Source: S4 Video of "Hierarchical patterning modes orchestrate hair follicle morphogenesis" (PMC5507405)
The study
The authors culture pieces of embryonic mouse back skin, add or block signalling molecules (FGF, BMP, WNT, TGFβ), and examine how hair follicle patterning and the arrangement of mesenchymal cells in the dermis respond.

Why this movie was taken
It compares four culture conditions side by side in embryonic day 13.5 dorsal skin explants from TCF/Lef::H2B-GFP mice. Top left, control; top right, 1 µg/ml FGF9 (a recombinant growth factor); bottom left, 10 µM LDN193189 (LDN, a BMP receptor inhibitor); bottom right, FGF9 plus LDN. Green is nuclear GFP from a WNT/β-catenin-responsive reporter; at the starting stage it marks dermal cell nuclei, and the authors use it to see how dermal cells are arranged. The printed clock runs from 480 to 2680 min in the usable frames; what time zero refers to and the exact frame interval are not stated. Scale bars 200 µm.

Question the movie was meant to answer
How does the arrangement of GFP-labelled cells change over time in each condition, and how do the four conditions compare?

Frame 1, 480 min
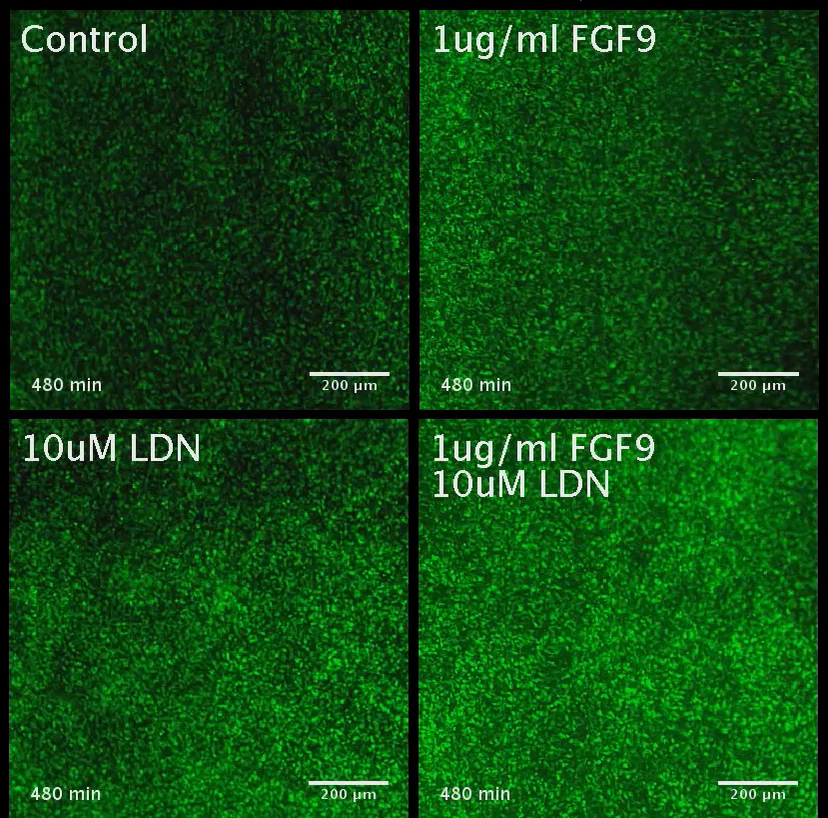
Embryonic skin at this stage is an epidermal sheet over a mesenchyme of motile fibroblasts, and the two layers build hair follicles by signalling to each other. In mouse back skin, WNT, EDA and FGF activity promotes epithelial placodes while BMP restrains them. Placode FGFs, notably FGF20, a close relative of FGF9, then draw nearby dermal cells into condensates beneath, largely by directed migration (PMC6107334). Here FGF9 bathes the whole tissue, so it supplies the signal without its normal local source, while LDN removes BMP receptor signalling. The combination asks whether dermal cells can still organise when one cue is everywhere and the other is blocked.

At 480 min the dermis is still essentially unpatterned in all four explants: labelled nuclei form a near-continuous carpet, with no compact, regularly spaced clusters. The LDN explant has a few vague brighter patches, the clearest near its centre, but no sharply bounded aggregate. GFP is weakest in the control and strongest with FGF9 plus LDN. That could reflect more WNT response or denser labelled cells, but explant variation, tissue depth or uneven focus could also explain it, and H2B-GFP is long-lived, so it partly records past WNT activity. Changes in cell arrangement will be more informative than brightness at this one time point.

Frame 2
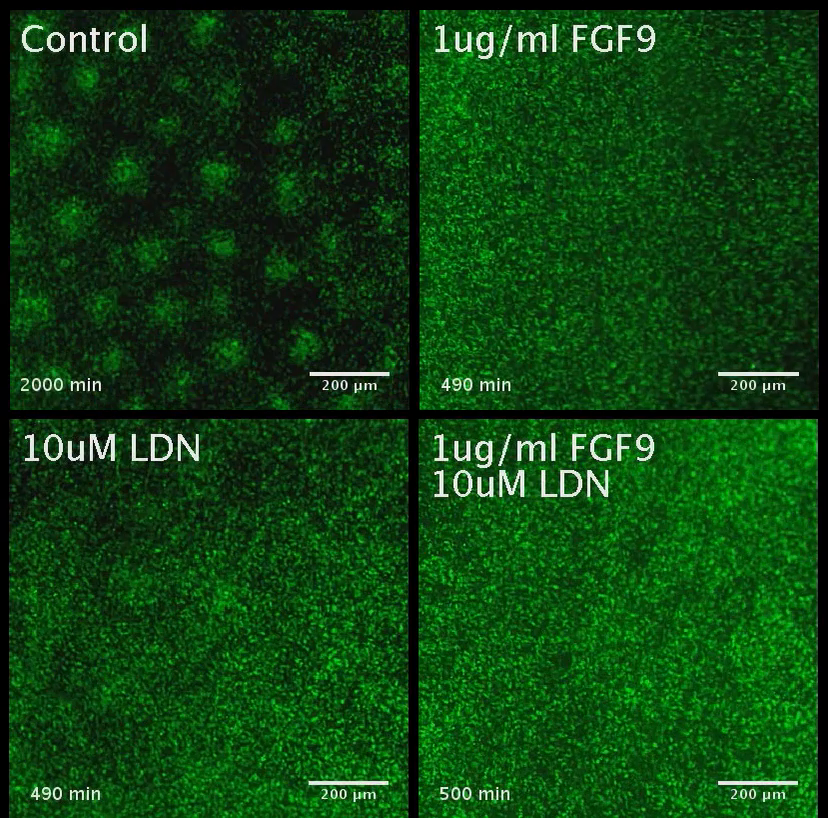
Left to its own signals, the control dermis has organised into a follicle-like array. By its 2000 min clock, labelled nuclei crowd into clusters with dense cores about 60 µm wide, nearest neighbours typically about 145 µm apart, and the dermis between them has thinned. Crowding paired with depletion is what fibroblasts migrating from surrounding dermis into condensates would produce, probably drawn by placode FGFs. The roughly 25 h in between are not shown, so cell paths and the order of cluster formation are unknown. WNT-reporter induction inside the clusters and its loss or dilution outside could contribute, as could GFP-positive placode cells overlying them. Scattered nuclei persist toward one side, and some clusters are faint, so patterning looks uneven or incomplete.

The treated explants are only at 490-500 min and essentially unchanged. Their near-uniform carpets say nothing yet about whether FGF9 or BMP receptor blockade alters patterning; that needs matched times.

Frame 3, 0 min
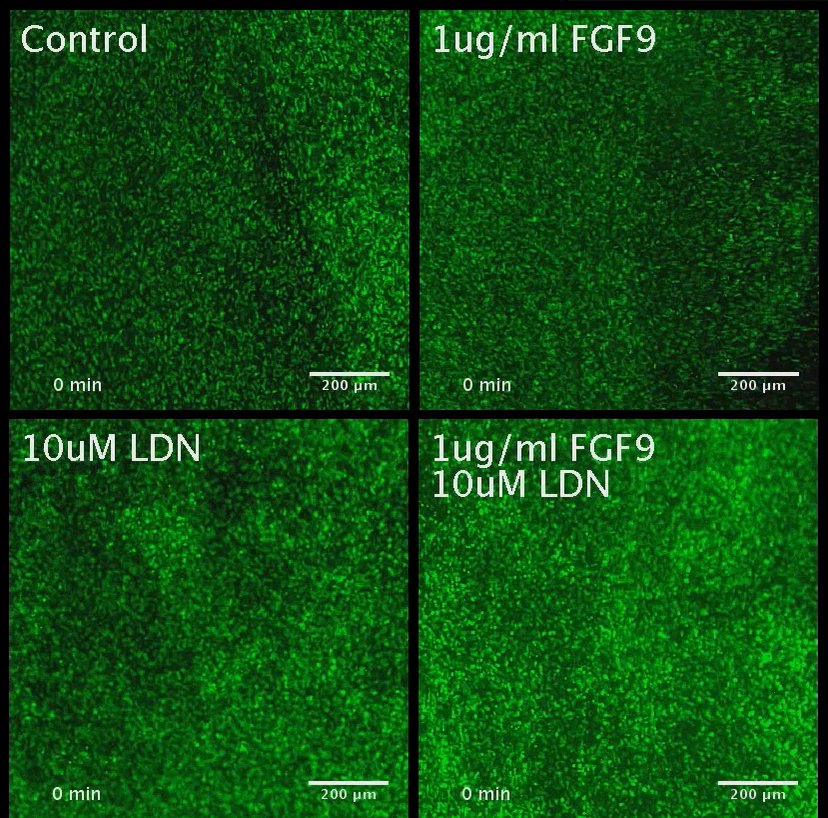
The control's condensates have not dissolved: all four clocks now read 0 min, so this is the starting state, seen after the later one. Read in clock order, the control dermis begins as a continuous carpet of labelled nuclei and has broken into spaced clusters by 2000 min. The array therefore arose during the recording. The starting dermis is not perfectly even, with a sparse oblique strip beside a brighter side, but this broad variation, perhaps regional anatomy or tissue depth, has no follicle-like spacing.

The FGF9 plus LDN explant is already brightest at 0 min, so its lead need not reflect hours of treatment. LDN also has vague patches at 0 min, but they are broad and lie elsewhere from the small central patch seen at 480 min. They are therefore unlikely to be its forerunners, and that later patch must have gathered, or gained GFP, during the first eight hours. FGF9 alone is only slightly brighter at 490 min than at 0 min, too small a change to read as a WNT response when focus also varies.

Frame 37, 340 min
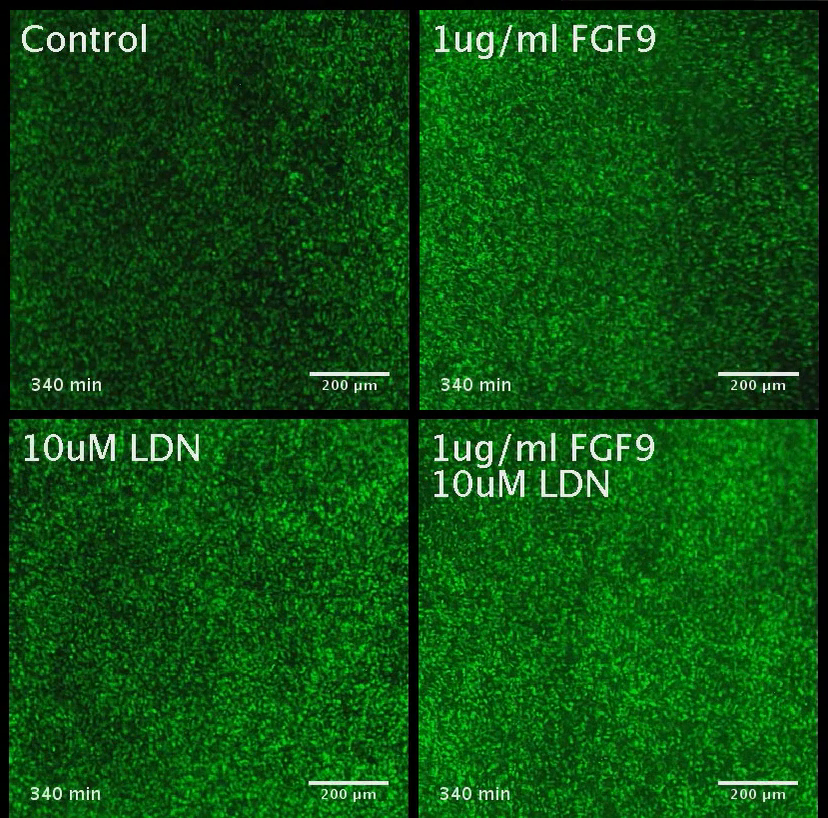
None of the four dermal populations has broken into a follicle array by 340 min, so the cells have yet to complete any large-scale sorting into condensates. The control's oblique sparse strip loses its sharp edge and LDN's broad patches fade. Cell mixing probably explains little of this: in similar E13.5 skin cultures most non-dividing dermal cells average only about 0.02 µm/min (PMC10553821), roughly 7 µm in this time, although recently divided cells travel faster. Tissue flattening and a shifting focal plane fit better, since LDN nuclei also become more sharply resolved early on.

The control has one small knot of brighter nuclei, about 40 µm across, beside the former sparse strip. It persists over the last two to three hours, so it could be a nascent condensate, but with no spaced neighbours that is a guess.

FGF9's brightening appears within the first two to three hours and then fluctuates. That favours settling or focus over steadily rising WNT-driven H2B-GFP.

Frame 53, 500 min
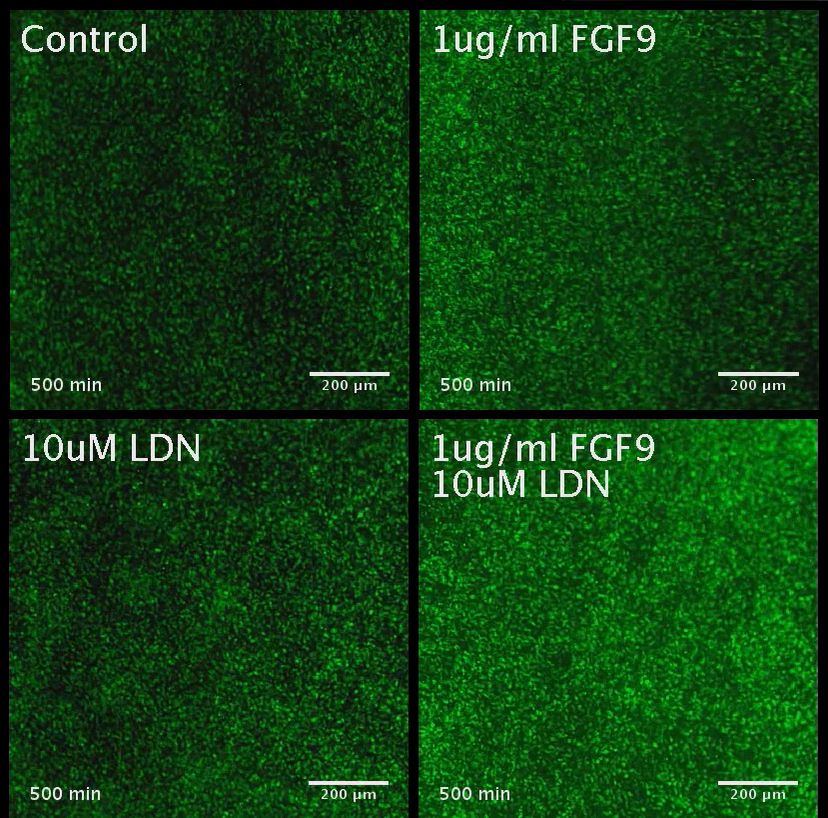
The LDN dermis is beginning to gather at spaced sites, although no explant has yet formed a cleared, follicle-like array. A diffuse patch roughly 70-90 µm across stands out near its centre by about 420 min, and by 480 min a second, fainter patch lies about 220 µm away. Both persist at 500 min even as the explant dims. They lack sharp edges and depleted surroundings, but their separation makes early local crowding more likely than chance unevenness.

The control has the barest hint of the same thing: one or two very faint broad patches beside the sparse strip from about 480 min. Its small knot has loosened into a diffuse patch, which weakens the earlier guess that it was a nascent condensate; a transient encounter of motile cells or a shift in focus would fit. FGF9 alone and FGF9 plus LDN remain carpets.

FGF9 nuclei dim gradually, while LDN dims mostly in the last 30 min. Stable H2B-GFP should not disappear that quickly, so focus or tissue depth explains the LDN drop better than falling WNT activity.

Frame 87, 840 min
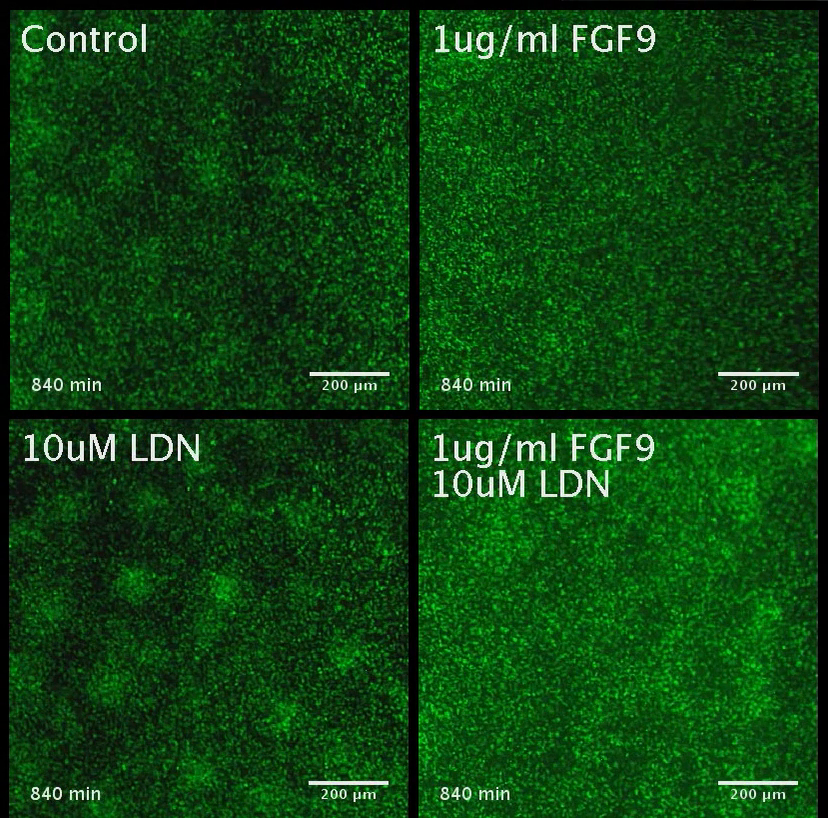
The LDN dermis is now breaking into a follicle-like array, so condensation does not require BMP receptor signalling. The central patch and its neighbour have sharpened in place, which supports early crowding, and several more sites become clear by 730-780 min while the dermis between them darkens. Their staggered appearance and nearly fixed positions suggest that each site gathers nearby fibroblasts, though individual cell paths cannot be followed and local reporter induction could add to the signal.

The control's first patches, about 230 µm apart, become recognisable between about 500 and 650 min and stay much fainter. Its founders thus trail LDN's by perhaps an hour or two, and the larger difference is how fast they strengthen. Removing BMP's restraint on placodes may promote condensation, but explant age could also explain LDN's lead.

FGF9 dermis remains nearly uniform. A local FGF9 bead gathers dermal cells around it in another recording from this study, so flooding the tissue probably masks the local differences that would guide cells. With FGF9 plus LDN, broad, irregular brighter areas emerge near one edge from about 650-730 min. These may be early crowding, but their uneven spacing and diffuse borders leave that uncertain.

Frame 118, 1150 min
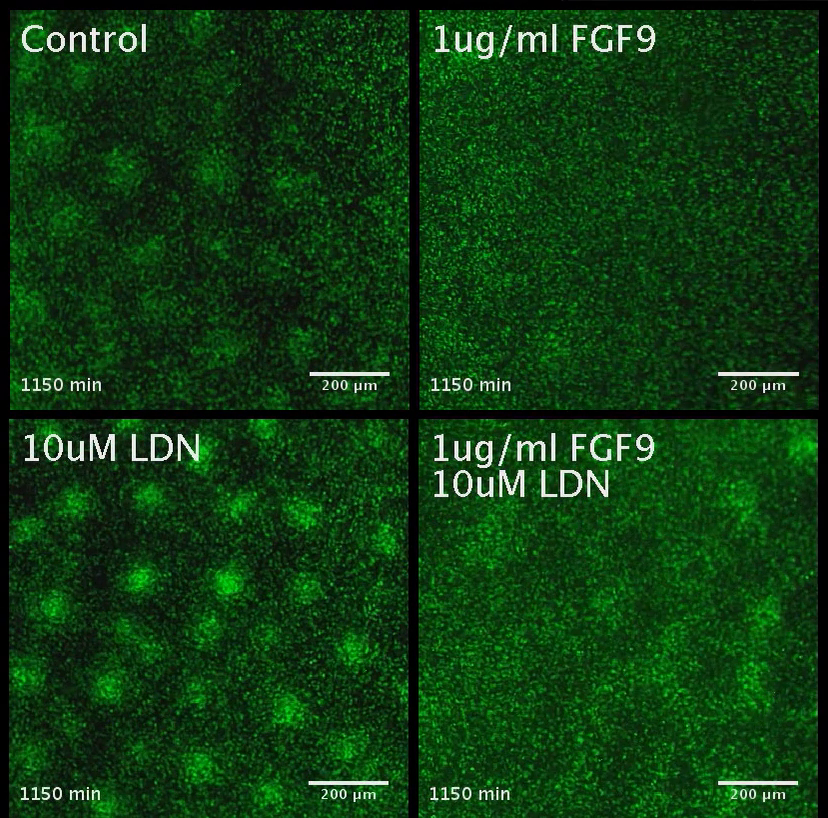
With BMP receptors blocked, the LDN dermis has completed much of a follicle-like array. Established clusters stay in place and brighten, with dense cores about 60 µm wide, while the dermis between them darkens. Weaker clusters become distinct in the gaps from about 1000 min, leaving nearest neighbours typically about 155 µm apart. Spacing therefore persists without BMP receptor signalling; another inhibitor, or local depletion of recruitable cells, could maintain it.

The control follows more slowly, its array at 1150 min resembling LDN's at 840. It keeps a carpet toward one side, so local maturity could contribute to the lag.

With FGF9 plus LDN, the irregular areas become a few lumpy aggregates as the surrounding dermis dims, and a fainter one appears nearer the centre by 1100 min. This strengthens the case for real crowding. FGF9 alone forms no array; a loose, very faint patch near one edge, seen from about 900-1100 min, is its clearest unevenness. My masking explanation is therefore incomplete: FGF9's effect apparently depends largely on BMP receptor signalling. Perhaps dermal cells retain a clustering tendency of their own that BMP restrains.

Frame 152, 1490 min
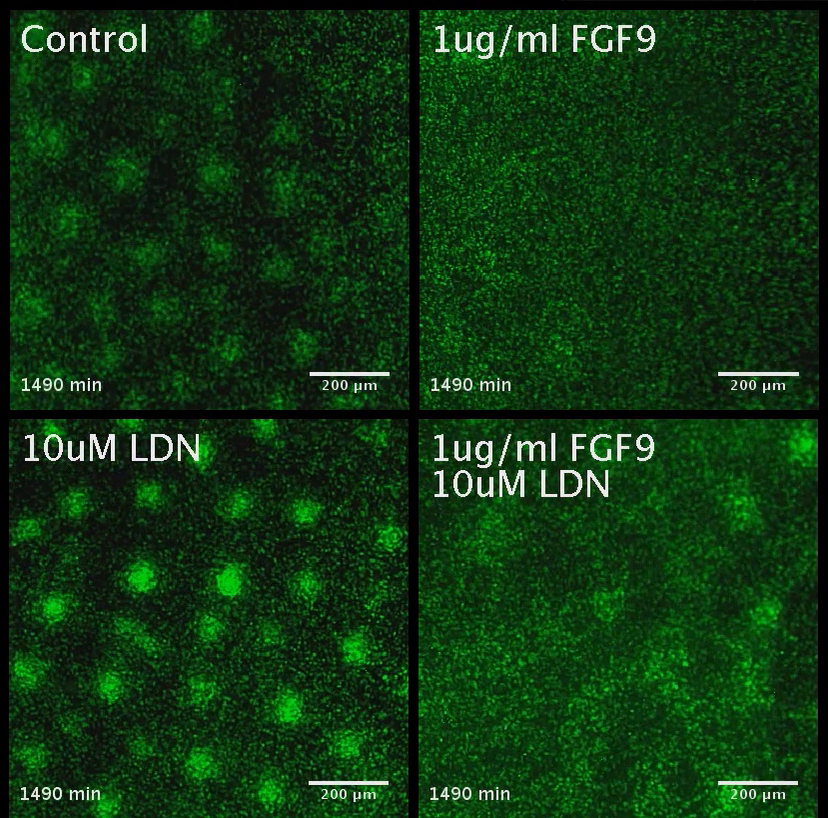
The LDN dermis has moved from founding condensates to consolidating them. No clearly new site appears, and existing clusters gain brightness relative to their surroundings at nearly fixed positions, while their cores keep a width of about 60 µm. That fits continued recruitment or packing, though reporter induction could add brightness. An elongated aggregate does not split; its long axis shortens from about 165 to 140 µm, suggesting that its two ends are drawing together. Some late, close-set clusters stay weak, perhaps because older neighbours have already taken the available fibroblasts.

The control is still adding sites: faint clusters become distinct between established ones and toward its residual carpet. This supports uneven local maturity and a slower version of the same programme.

With FGF9 plus LDN, a few aggregates gain definition, including the one nearer the centre, while another near the edge stays diffuse and most dermis remains a carpet. Blocking BMP receptors therefore restores only partial, irregular clustering so far. A dermal clustering tendency remains possible, but residual placode guidance, not visible here, is an alternative. FGF9 alone still has no array beyond the control's patterning time, making simple delay less likely, although its one faint edge patch persists in place.

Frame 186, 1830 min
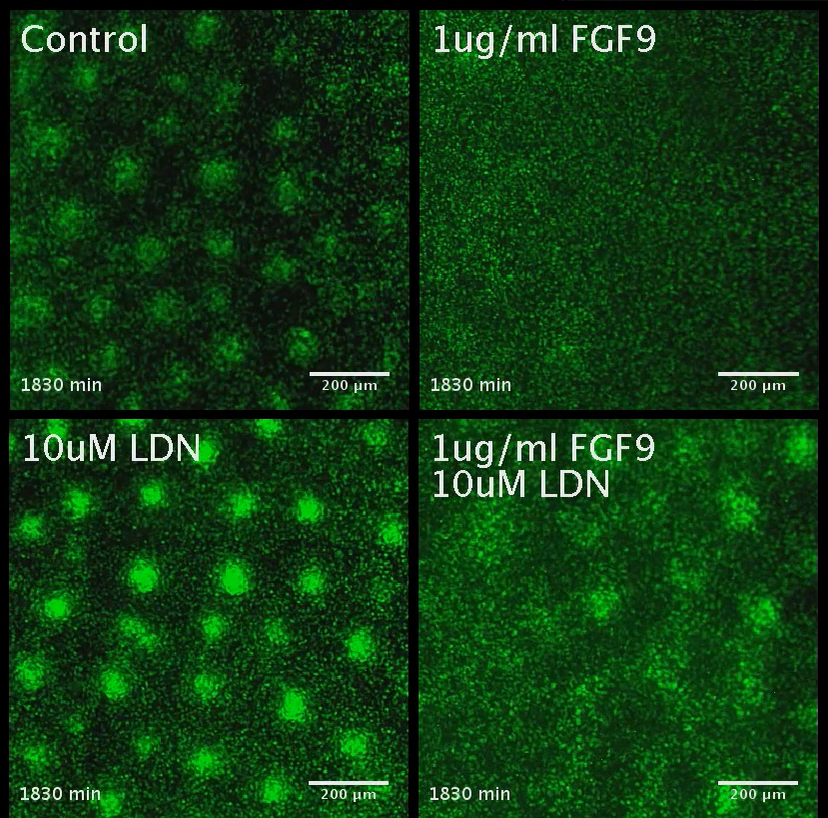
The FGF9 plus LDN dermis is still organising, so its clustering is slow rather than arrested. Its aggregate nearer the centre tightens and brightens in place, another toward the edge gains definition, and faint patches become discernible in the former carpet. One lies between two established aggregates, about 200 µm from each, hinting at follicle-like spacing, though most patches remain irregular. FGF9 alone keeps an otherwise even carpet with its single weak edge patch slightly more distinct, so relief from BMP receptor signalling still looks necessary for an array under excess FGF. A dermal self-clustering programme, perhaps driven by another signal such as TGFβ, would fit; dermal cells can coalesce without epithelial signals under some conditions (PMC10553821). Placodes are not visible here and cannot be excluded.

The LDN array mainly consolidates. Its elongated aggregate draws in to a two-lobed body about 110 µm long, and a weak late cluster becomes clearer, so older neighbours had not exhausted the recruitable cells, as I suggested. The control's later clusters also sharpen, without large-scale rearrangement. Overall brightness rises and falls between time points, so reporter level says little here.

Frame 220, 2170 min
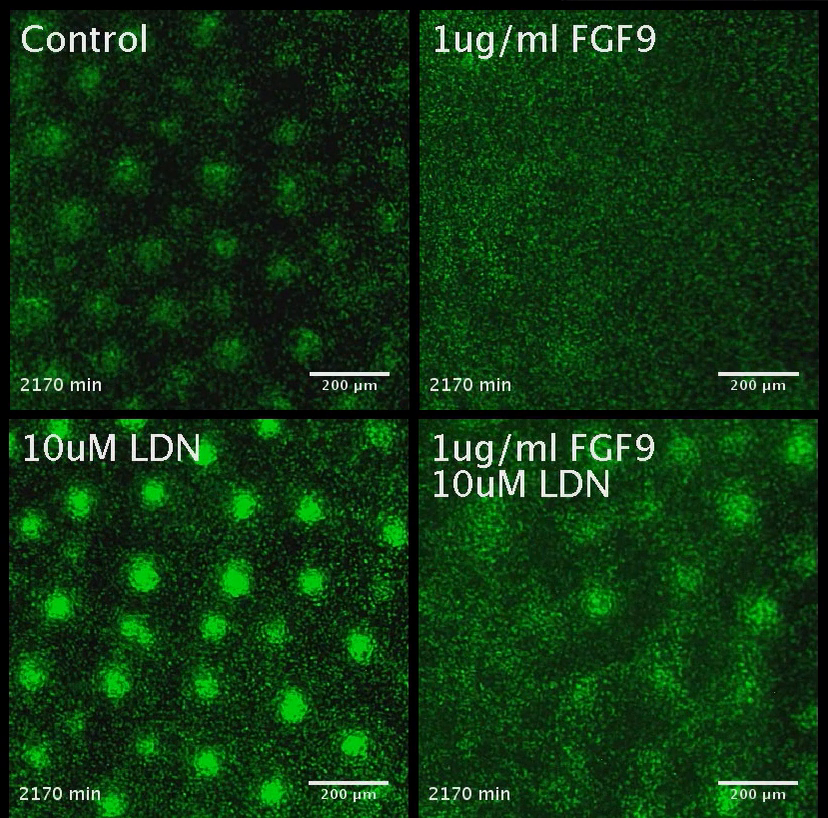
The FGF9 plus LDN dermis is turning irregular crowding into a more follicle-like array. The faint patch between two established aggregates becomes a distinct cluster, another gains definition in the former carpet, and the surrounding dermis thins. Across this half of the explant, the main neighbouring sites now lie about 205-230 µm apart, so my description of the rescue as "partial, irregular" is becoming less apt. One site remains drawn out and the opposite side is still mostly carpet.

Since the added FGF9 should reach all cells, it is an unlikely source of this spacing. Aggregates that attract nearby cells and deplete their surroundings could generate it within the dermis, with TGFβ a plausible attractant. Unseen placodes remain an alternative.

FGF9 alone still has no array at 2170 min, strengthening the case that BMP receptor signalling helps keep its cells spread out; its lone weak patch shows that local crowding is not wholly abolished. The LDN and control arrays keep their sites, suggesting that established condensates are stable. LDN's two-lobed aggregate goes on shortening, to about 100 µm, without separating into two.

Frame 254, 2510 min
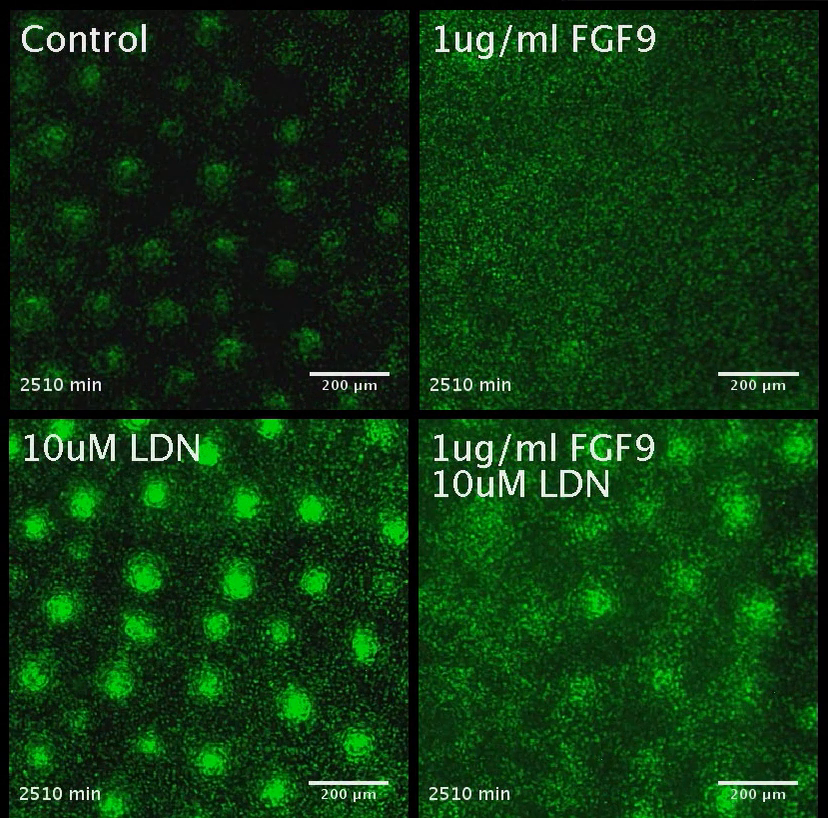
The condensates are now maturing in place rather than multiplying. In the LDN explant, cores stay fixed while several gain a concentric fringe of curved rows of nuclei, clearest by 2510 min, and some control clusters look similarly ringed. A closer control recording from this study shows elongated nuclei in concentric arcs around condensates, so fibroblasts may be wrapping around each one; dimmer nuclei there beside the bright core could be epithelial bud cells, which this view cannot separate. LDN's two-lobed aggregate rounds into a compact body, its long axis falling from about 100 to 85 µm. Merging by cohesion fits better than splitting into two. The control dermis between clusters darkens further, partly because its overall signal drops.

With FGF9 plus LDN, two diffuse sites in the former carpet tighten into clusters about 205 µm apart, strengthening the case for slow, spaced self-organisation, though one half remains patchy.

FGF9 alone still has no array. Its faint patch near one edge, present for many hours, becomes more conspicuous by 2400-2500 min; it could be weak crowding, but it has no sharp border, cleared surround or spaced neighbours. BMP-dependent spreading still looks dominant.

